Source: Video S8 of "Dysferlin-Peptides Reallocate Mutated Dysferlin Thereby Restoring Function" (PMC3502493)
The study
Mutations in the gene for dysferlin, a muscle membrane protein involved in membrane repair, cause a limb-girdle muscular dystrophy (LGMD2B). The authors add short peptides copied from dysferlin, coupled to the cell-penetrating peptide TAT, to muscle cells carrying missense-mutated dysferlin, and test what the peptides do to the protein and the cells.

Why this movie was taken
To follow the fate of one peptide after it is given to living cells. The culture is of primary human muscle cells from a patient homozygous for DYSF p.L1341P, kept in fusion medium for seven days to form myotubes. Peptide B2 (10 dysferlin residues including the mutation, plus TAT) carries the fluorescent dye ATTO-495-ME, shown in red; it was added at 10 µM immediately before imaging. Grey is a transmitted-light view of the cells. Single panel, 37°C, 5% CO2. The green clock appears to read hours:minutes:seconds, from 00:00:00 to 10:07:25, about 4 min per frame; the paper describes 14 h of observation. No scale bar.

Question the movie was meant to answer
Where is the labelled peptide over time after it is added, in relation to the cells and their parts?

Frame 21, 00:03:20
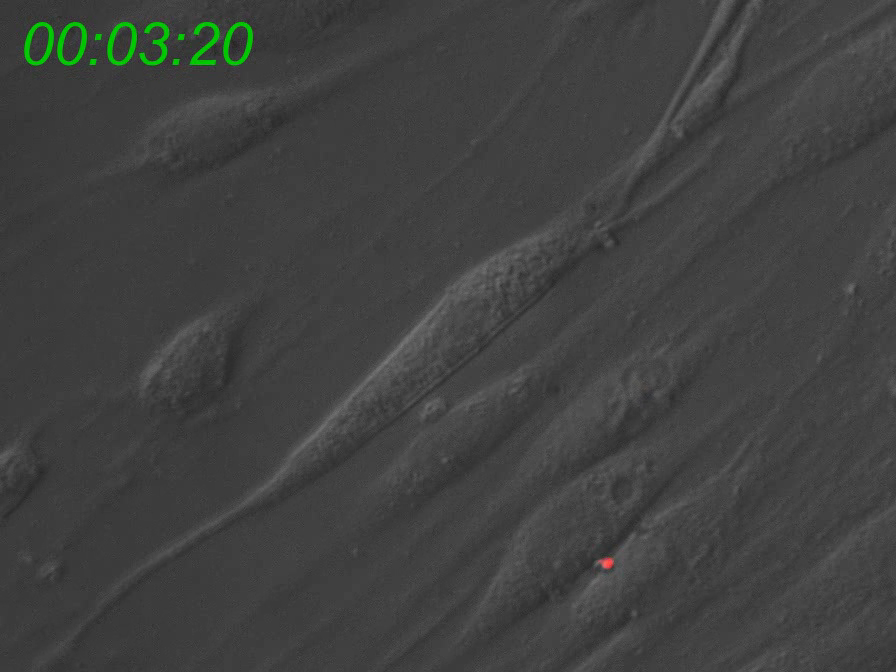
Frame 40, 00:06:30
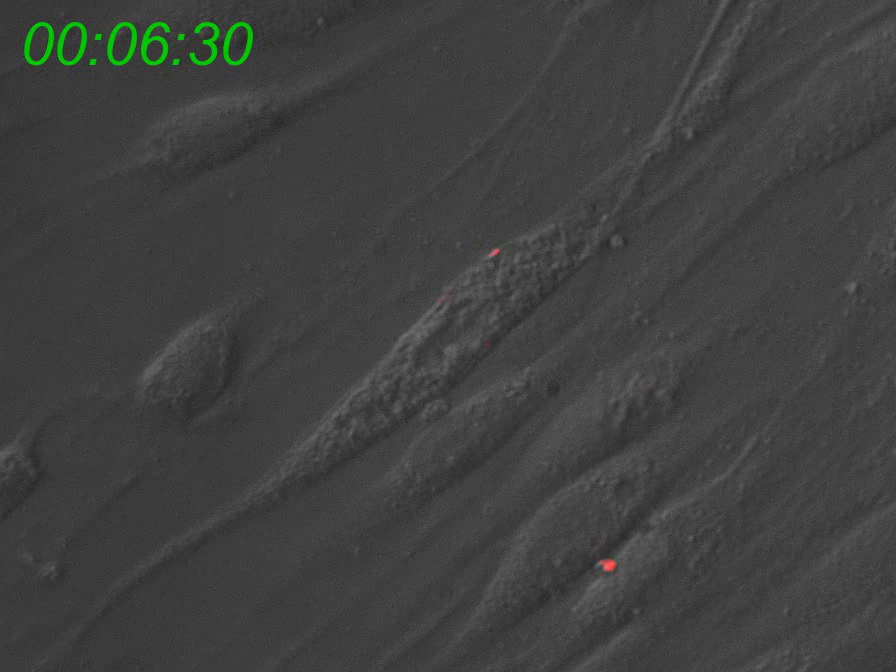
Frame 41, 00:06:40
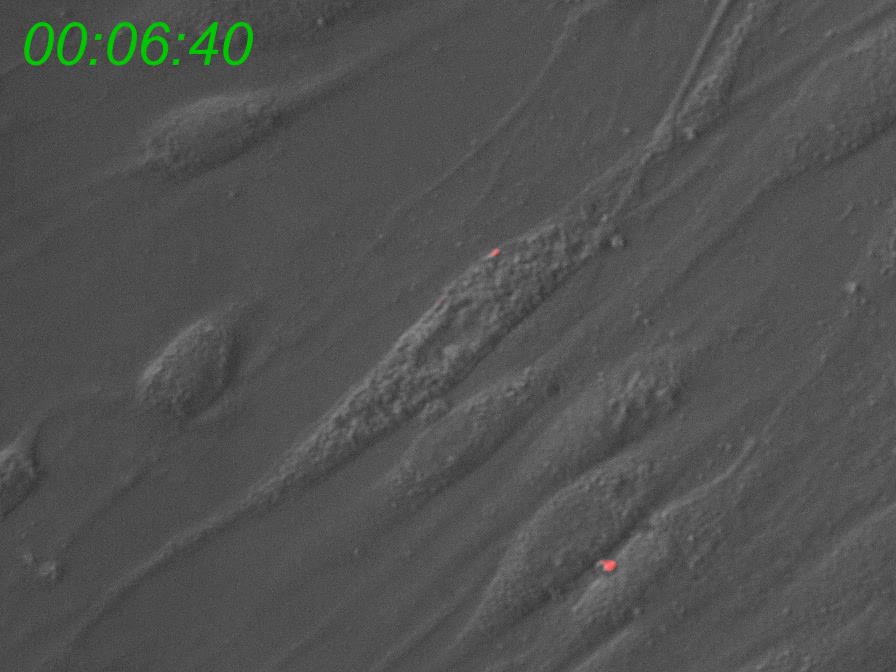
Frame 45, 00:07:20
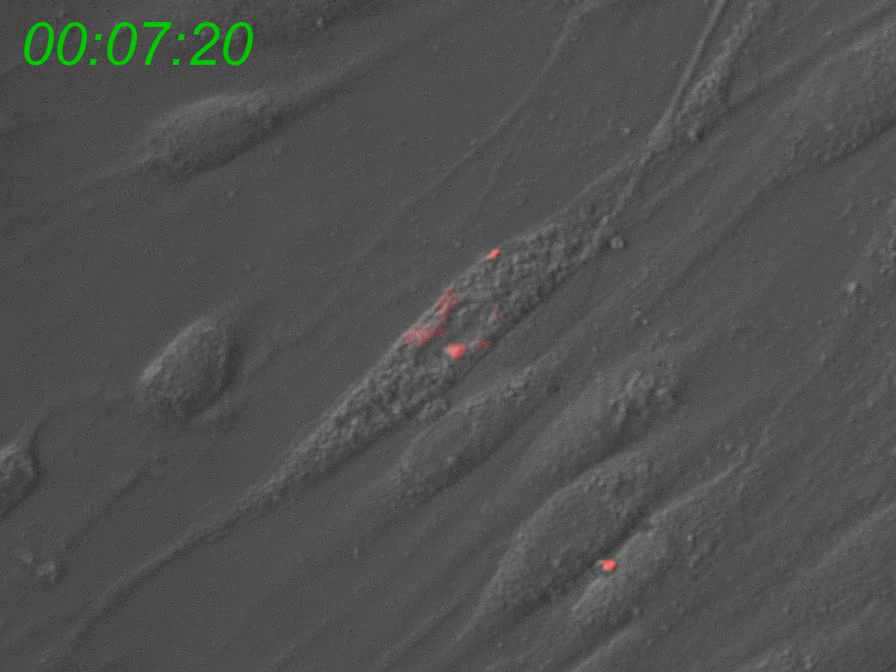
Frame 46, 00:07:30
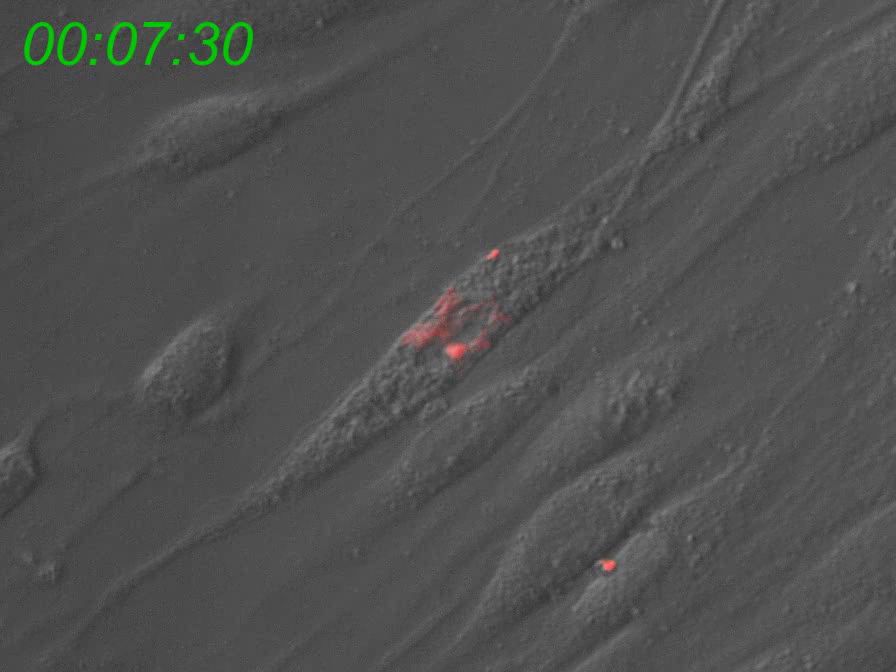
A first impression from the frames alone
Whole-cell coarsening comes before any B2 entry into the same cell. Seen: from about 04:30 the cell's granules coarsen. Around 05:50-06:00 its smooth surface relief is lost along the body. Only from 06:10 does B2 mark the margin, and internal patches follow from about 07:00. Neighbours do not change then, so a shared focus shift is unlikely. Established: cytosol that is diluted by swelling or lost through a leak has a lower refractive index, so organelles and nuclei stand out in transmitted light. Inference: membrane or volume control fails first and lets B2 in, so uptake is a result of injury rather than the normal action of TAT. Bound peptide below display threshold could still be the trigger.

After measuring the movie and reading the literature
Muscle cell turns coarse before peptide appears inside
In a movie meant to show a fluorescent peptide entering a patient's muscle cell, the central cell (1 of 1 at 10-second resolution) turns coarse-grained for about 100 seconds and its nucleus suddenly stands out before any peptide is visible inside; 4 of 10 other filling cells show a clear earlier coarsening too, which suggests, but does not prove, that the peptide is filling injured cells.

What could not be tested comes first. No impermeant dye, unilluminated field, healthy cell or no-peptide control exists for this experiment, and red is clipped to zero below a threshold. Cause and membrane state are therefore inference.

What is seen is clear in the one cell named. The central cell, the one printed in Fig. 5, has steady grain for four minutes. From about 04:30 it coarsens along the whole body, and between 05:50 and 06:00 the nuclear outline springs into view. First red appears at 06:10 as a spot on the margin, inner patches at 07:00, then outward spread. The ends coarsen as early as the middle but redden much later. Distant neighbours, drift and brightness exclude a focus or gain artefact here. Two details of the first reader's account fail: a touching neighbour also begins to coarsen, and the edge relief in mid-body fades after 06:00, not before.

How general is it? Less than my first draft said. Of 11 cells that fill with peptide, 5, the main cell included, coarsen clearly beforehand; 2 do so only when the background also changes; 1 depends on the baseline; 3 do not by this measure, although one of these has a bleb before red. One further cell coarsens and never fills, so coarsening does not suffice. Most neighbours fill during an unsampled half hour. Later, all 12 cells are nearly still over an hour, unlike their first minutes; that fits dead cells, with the caution that compression favours stillness.

The reading kept is that in the main cell injury precedes bulk entry. Whether dim peptide on or in the cell triggered it is open, and 'B2 causes the injury' is compatible with 'injury lets B2 in'. The other movies are too short or of another kind.

Precedent is strong. Fluorophore-TAT left outside cells and illuminated damages membranes and admits an impermeant dye. Labelled R9 enters bacteria in bulk after contents leak, but enters vesicles before leakage. A review notes that repair can mask such damage; a role for defective repair is untested here.

The source paper prints the smooth and coarse states and calls uptake rapid and efficient; the passages read do not mention coarsening or its timing. If the main cell had failed, its ER-like pattern describes where dye-peptide binds in a failed cell. This does not bear directly on the paper's functional tests with other peptide preparations.

Verdict: observation confirmed in 1 cell, causal reading partly supported, a new case of a known kind.

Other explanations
1. Dim peptide enters first below threshold and causes the coarsening (25%). For: clipping; labelled R9 enters vesicles before leakage. Against: first visible red is local when coarsening is already body-wide. Not excluded.
2. Peptide toxicity without light, as cause (25%). 10 µM arginine-rich peptide in DMEM; not separable from phototoxicity here.
3. Light, handling or spontaneous death without peptide as cause (15-20%). For: the unfilled cell coarsens too. No control field.
4. Productive translocation into live cells, with coarsening a harmless swelling (10-15%). For: 3 of 11 cells fill without measured coarsening. Against: blebs, later stillness.
5. Focus or display artefact: <3% for the main cell; a real possibility for the f81-84 onsets of upL and lowR.

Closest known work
Nearest, opened: PMC3056768. TMR-TAT held outside HeLa cells and illuminated causes blebbing, impermeant-dye entry and death. Same: fluorophore-TAT in the bath under imaging, membrane damage. Differs: other dye and cells, deliberate strong light; the passages read do not show coarsening minutes before peptide appears.
PMC11292251 (opened): labelled R9 enters E. coli in bulk after calcein leaks, but enters vesicles before leakage. Same order, in bacteria.
PMC3816665 (opened passages): CPPs can breach the membrane and admit Ca2+; repair may mask it; fluorescent CPPs can be phototoxic.
PMC3904941 (opened passages): uptake measured in cells with normal nuclei; no timing of injury.
PMC8616321 (not opened, abstract): acridine orange is a photosensitiser; that ATTO 495 resembles it is recalled, untested.
Left as new: only the timed order in a dysferlin-mutant human muscle cell, in one movie.

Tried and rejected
Withdrawn from the first draft: '6 of 7 other cells coarsen first'. One (roundL) depended on a baseline I had chosen differently, and one (upL) coincided with a background rise; with three baselines, five cell-free areas and four added cells the clean count is 5 of 11. N1 keeps its place, but its onset moves from f38 to f55 or f81 with the baseline. The earlier 60 s stillness comparison was uninformative (0.93 before as well as after) and was replaced by 5 min early against 1 h late. Also rejected: focus or drift for the main cell; f41 brightness step as the source of red; coarsening as a wave following red. Sub-threshold red search: uninformative. Other movies: unsuitable controls. The f118 texture jump was not used.

